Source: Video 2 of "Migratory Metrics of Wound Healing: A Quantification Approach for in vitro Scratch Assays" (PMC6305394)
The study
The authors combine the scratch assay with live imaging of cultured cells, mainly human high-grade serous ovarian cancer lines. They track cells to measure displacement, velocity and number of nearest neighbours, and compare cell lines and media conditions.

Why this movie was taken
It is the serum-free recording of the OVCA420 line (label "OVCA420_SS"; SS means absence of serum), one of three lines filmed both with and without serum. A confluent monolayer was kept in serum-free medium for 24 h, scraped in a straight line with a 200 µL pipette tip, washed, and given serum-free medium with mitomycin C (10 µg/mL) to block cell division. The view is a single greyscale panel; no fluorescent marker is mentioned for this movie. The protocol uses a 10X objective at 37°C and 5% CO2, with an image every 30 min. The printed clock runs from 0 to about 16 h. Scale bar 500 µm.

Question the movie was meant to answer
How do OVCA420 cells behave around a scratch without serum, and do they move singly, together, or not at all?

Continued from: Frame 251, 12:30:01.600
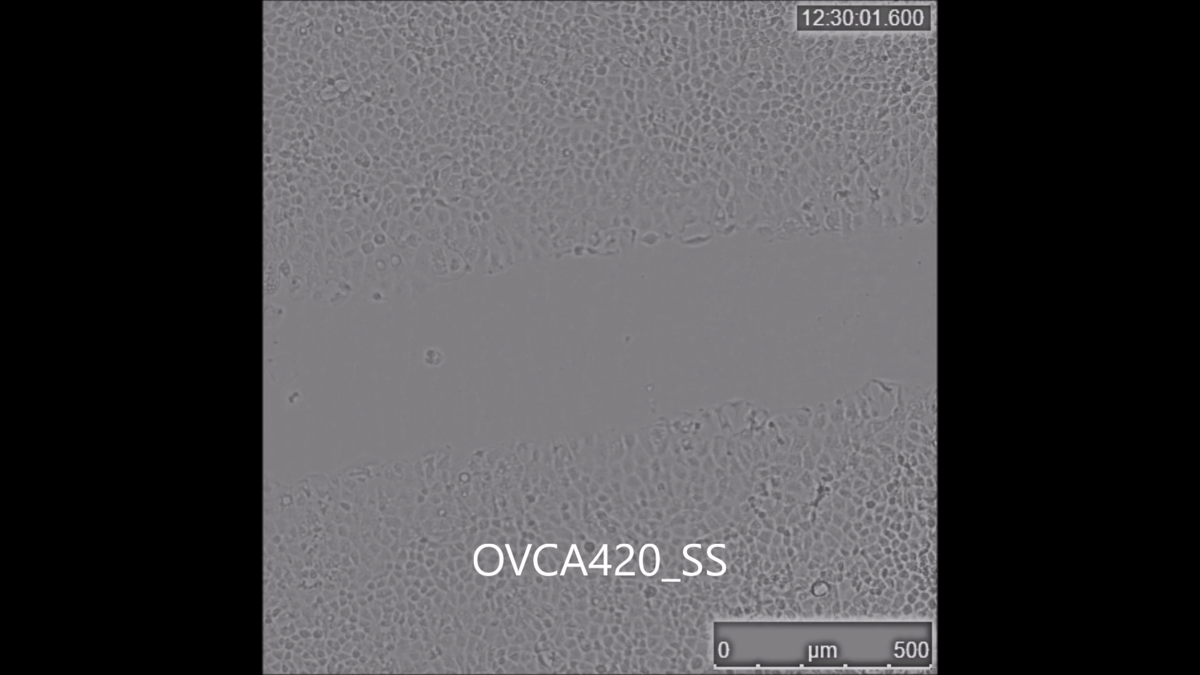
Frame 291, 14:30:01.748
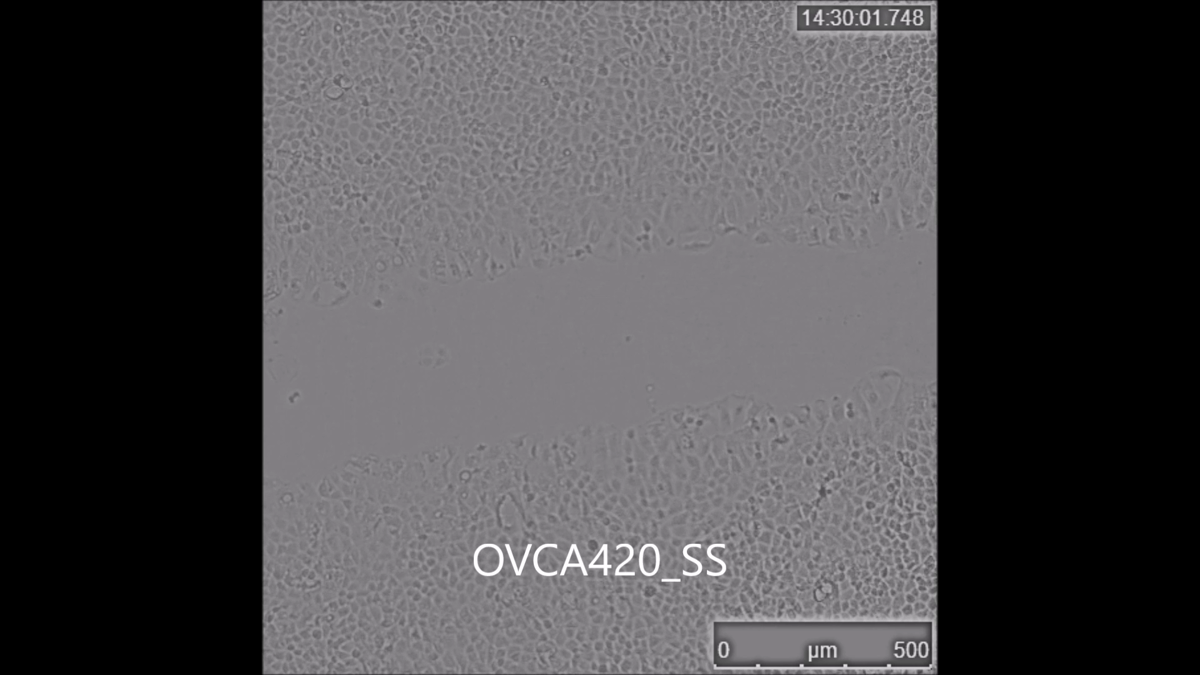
The OVCA420 sheets keep migrating as connected fronts without serum, each margin gaining roughly 10 µm in two hours. The gap is now about 365 µm, and no cell breaks away. At the pocket behind the lower rim, stretched cells cross the opening by 13:30, then a broad, flat front pushes onward. This suggests neighbours are crawling into the opening and spreading, although its smooth interior means it may not be fully sealed.

The cells are dividing repeatedly, at the edges as well as behind them. On the upper margin a rounded cell becomes a pair at 13:00, and beside the lower pocket a tall cell becomes a dark two-lobed body at 14:00 and two smaller round daughters by 14:30; at least half a dozen such pairs appear across the field in these two hours. In the gap, the small island now has four cells, one cross-shaped set of borders between them at 13:00, which then flatten and fade as they spread. The distant round cell behind the lower margin grows lumpy but stays one compact body, so it is probably a dead or loosely attached cell rather than a mitosis.

Roughly 150 µm behind another stretch of the lower margin, a smooth oval with dark borders opens within the last 30 minutes, perhaps a tear or blister in the sheet.

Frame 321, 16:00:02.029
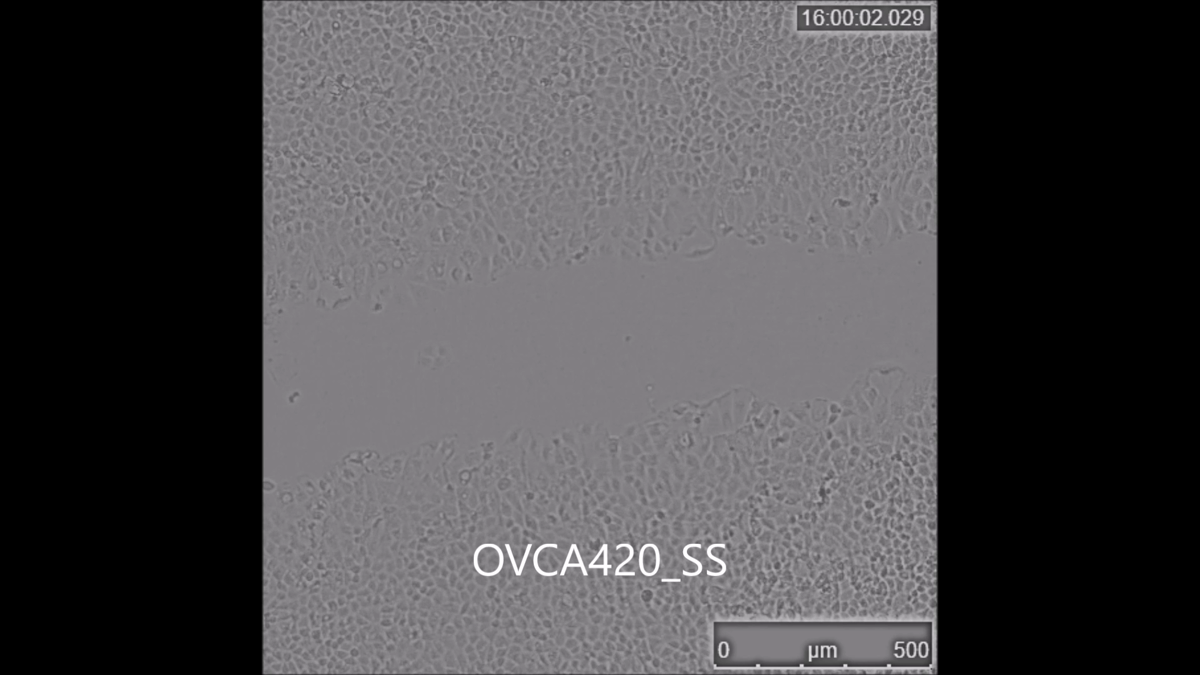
The starved OVCA420 sheets are still migrating as connected fronts, gaining about 10–13 µm per margin in 90 minutes. About 39% of the gap has closed by 16 h, an average near 7 µm per hour per margin, with no cell escaping. A broad, smooth-rimmed front with stretched followers pushes from the lower margin. On the upper margin the dark arched rim still bows forward with a smooth area behind it, either a flattened cell or another bridged opening.

Beside the lower front, the two daughters born at 14:00 flatten away by 15:30. Their neighbour rounds up at 15:00, is cleaved in two at 15:30 and starts to spread as two cells by 16:00; an upper-margin cell does the same over the same hour. In the gap the four-cell island stays put and spreads. The mitomycin block is therefore incomplete, and the deep sheets look more tightly packed than at the start, although cells there hardly move; new cells are the likeliest reason. The rows nearest the upper gap are instead sparser than at first, as expected if the front is stretched by its own advance. Far behind, the long-lived round body is still a single compact body. The smooth oval narrows to a slit and vanishes, fitting a transient tear that resealed or a blister that collapsed.

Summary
Two starved OVCA420 sheets partly closed a scratch by migrating as connected fronts. At time zero the margins faced a bare gap about 565 µm wide. Both began to advance within the first hour, the upper by about 10 µm and the lower by about 7 µm, and kept moving at a nearly steady pace, without a long lag or sustained acceleration. By 10:30 about a quarter of the gap had closed, and by 16:00 about 39%, unevenly along its length. Each margin averaged about 7 µm per hour, the upper slightly more than the lower.

The movement belonged to the first few cell rows: it fell to about a quarter of its edge speed around 100 µm back and was close to nil beyond 160–200 µm. Cells near the edges became stretched toward the gap. Margin cells probably pull through integrin adhesions, with cell–cell junctions passing tension to followers. This is inferred from cell shape and from work in other epithelia, since neither force nor protein was imaged. Cells also divided throughout, despite mitomycin C: at least 25 were seen to round up and become pairs. Cell density rose by roughly 20–30% deep in the sheets, where cells hardly moved, and fell by roughly a fifth in the rows beside the upper gap. That pattern favours a front drawn out by its own cells, but new cells probably helped to supply the sheet.

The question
Without serum, OVCA420 cells move together. Both margins advance as continuous edges from the first hour to 16:00, and no cell is seen to escape and migrate alone. The only cells in the gap, an island of two that became four, were there from the start and did not travel. The frames at 00:00, 06:30, 10:30 and 16:00 show this best. The stretched followers at 10:30 and 16:00 support mechanical coupling.

The movie answers the mode of movement clearly but the wider question only partly. Closure cannot be read as pure migration, because division continued. It contains no serum-fed control. The same paper's serum movie of this line shows separate, elongated cells in the gap by 16 h, but its layer starts much sparser and patchier, so serum and cell density cannot be separated. Individual paths and neighbour exchange also need tracking.

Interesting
1. Division despite mitomycin C. The island in the gap is the clearest case: one flat cell rounded up at 11:30 and split at 12:00, its neighbour followed by 12:30, and four cells were spreading by 13:00. A very large upper-sheet cell stayed round from 01:00 and cleaved at 03:30. An incomplete block, or cells past replication when the drug was added, could explain the early divisions; those after 12 h favour an incomplete block. Confidence: high that cells divide, low on the reason. Test with H2B imaging, EdU and a mitomycin dose series.

2. Bridged openings at the rim. A pocket behind the lower margin widened by 10:30 under a thin arch, then neighbours entered it. A dark arch on the upper margin forms by 09:00 and persists at 16:00. Keratinocytes can form suspended, contractile bridges over substrate without matrix (PMC4309897), so strong junctions over patchy adhesion are plausible here; very flat cells remain possible. Confidence: moderate. Test with membrane and actin labels, confocal sections and fibronectin coating.

3. Transient openings inside the sheet. A smooth polygon appeared by 08:30, shrank and was gone by 16:00; two bright-centred openings appeared at 12:00 in the upper sheet beside a dark body; an oval appeared at 14:30 and vanished by 16:00. They could be tension tears that reseal, holes left by lost cells, or fluid-filled blisters. Confidence: low to moderate. Test with z-stacks, medium dye and myosin inhibition.

